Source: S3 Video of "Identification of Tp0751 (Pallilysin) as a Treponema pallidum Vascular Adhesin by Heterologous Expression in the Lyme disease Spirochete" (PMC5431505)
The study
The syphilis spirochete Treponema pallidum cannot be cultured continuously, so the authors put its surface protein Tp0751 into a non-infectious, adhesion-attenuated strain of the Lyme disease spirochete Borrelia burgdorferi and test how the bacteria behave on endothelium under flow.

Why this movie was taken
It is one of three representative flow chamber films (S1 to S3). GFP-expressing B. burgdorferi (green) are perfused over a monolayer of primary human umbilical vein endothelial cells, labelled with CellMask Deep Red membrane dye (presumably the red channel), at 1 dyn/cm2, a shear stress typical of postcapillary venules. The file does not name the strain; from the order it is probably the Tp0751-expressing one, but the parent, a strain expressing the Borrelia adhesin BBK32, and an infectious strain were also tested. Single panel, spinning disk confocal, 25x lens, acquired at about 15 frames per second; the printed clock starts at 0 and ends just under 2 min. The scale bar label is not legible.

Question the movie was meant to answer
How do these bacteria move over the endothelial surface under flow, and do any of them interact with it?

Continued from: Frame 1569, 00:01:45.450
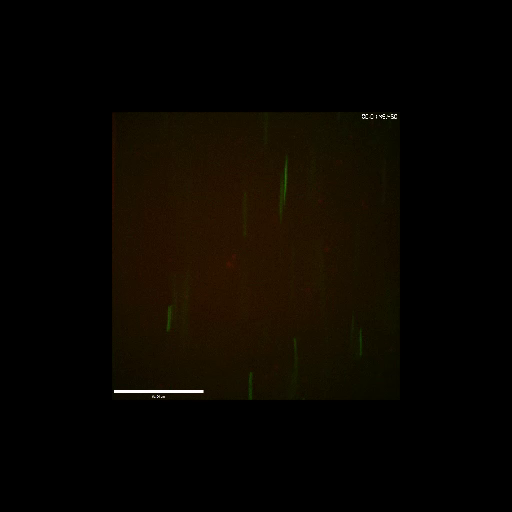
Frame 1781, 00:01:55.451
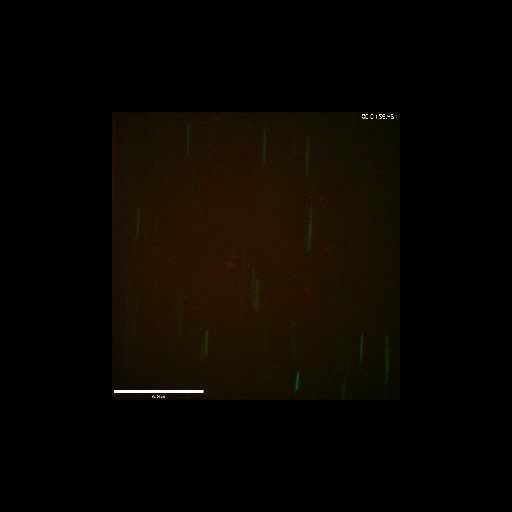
The flow is still sweeping the spirochetes past the endothelium as the film ends, with no sustained capture visible. By the printed clock about 14 s pass (I read 1:45.5 to 1:59.5). No GFP-labelled cell keeps its place beside the fixed CellMask spots. Two narrow streaks 0.2 s apart, near 1:54, almost coincide, but each is longer than a resting body, as a moving cell's trace is, so they are probably two cells in one lane.

A glow near 1:52.5 is confined to an oval drawn out along the flow and is gone by the next sample. A local patch argues against illumination flicker here and supports a bright clump passing above focus.

Over two minutes, then, the bacteria show transport without accumulation. Cells near the same spot 0.2 s apart were no commoner than chance overlap, apart from the arc-shaped cell that stopped briefly near 8 s. A poorly adhesive strain would behave this way. In mouse venules, non-infectious *Borrelia* made 94% fewer brief contacts than infectious ones and no stationary adhesions (PMC2542414). An adhesin making rare, subsecond bonds is not excluded, and the strain is not named.

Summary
Flow carries GFP-labelled *B. burgdorferi* over a stationary endothelial monolayer. To stay, a spirochete must come within adhesin reach, bond quickly and resist drag. Fluid speed rises with height, so cells nearer the wall should travel more slowly.

Over two minutes the bacteria passed through without accumulation. Most covered about 1.4 scale-bar lengths in 0.2 s, or roughly 350–700 µm/s if the bar is 50–100 µm, which places them several micrometres above the wall. A few compact cells drifted steadily at a third to a half of that (60.4, 65–66 and 70.4 s), probably nearer the wall. One cell stopped: near 7.8–8.0 s it lay as a sharp arc across the flow, swung one arm downstream, then probably moved on. About nine bacteria were in view on average, with swings no larger than random arrival would give. The exception was a lull from about 52 to 62 s, when delivery roughly halved. The CellMask spots stayed fixed and sharp, so focus was stable.

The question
Movement is clear: bacteria travel along the flow as narrow streaks or broad, slanted smears (39.0 s, 1:23), and none is retained. Across samples 0.2 s apart, cells lying in the same place were no commoner than chance overlap. The lull near 53–60 s is a good test, because no sharp, stationary bacterium remained after earlier surges.

Interaction is rare but perhaps not absent: the arc-shaped cell near 8 s is the one likely catch, lasting at least 0.2 s and less than 0.6 s. Catches shorter than about 0.2 s could be missed, and most cells passed beyond adhesin reach.

The companion films show what holding looks like at a similar flow speed. In S1 one spirochete stays anchored, sharp-outlined and swinging, throughout; in S2 several stay in place for many seconds. This film has none, so it resembles a poorly adhesive strain. In earlier work Tp0751 gave such a strain the ability to adhere to these endothelial cells (PMC5040251). The strains are unnamed here, so this movie alone cannot show what Tp0751 does.

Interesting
1. The arc near 7.8–8.0 s looks like part of a body held while the rest is swept round. A brief adhesin bond is likely; snagging on surface relief is possible. In mouse venules most *Borrelia* contacts are such attach-and-release events (PMC2542414). I am fairly sure of the stop, not its cause. Full-rate tracking in adhesin-deficient cells and over uncoated surfaces would test it.

2. Some bodies slow gradually without stopping. A small dot fell from about two bar lengths per second to under one near 81.6–83 s, and a short cell slowed near 65–66 s. Sinking toward the wall would explain this; weak, rolling bonds could too. The dot may be a fragment or debris. Confidence in the slowing is high. Imaging height, or using killed cells of the same density, would separate the causes.

3. Diffuse GFP-channel glows repeatedly appeared for a single sample, strongest near 53.6 s, 60.8 s, 1:45.1 and 1:52.5, often drawn out along the flow. They are probably bacterial clumps carried far above focus, which would affect dose and wall contact. I am fairly confident for these local glows, less so at 1:40, where the whole field brightened and excitation flicker is possible. Imaging higher planes and counting clumps in the perfusate would test this.

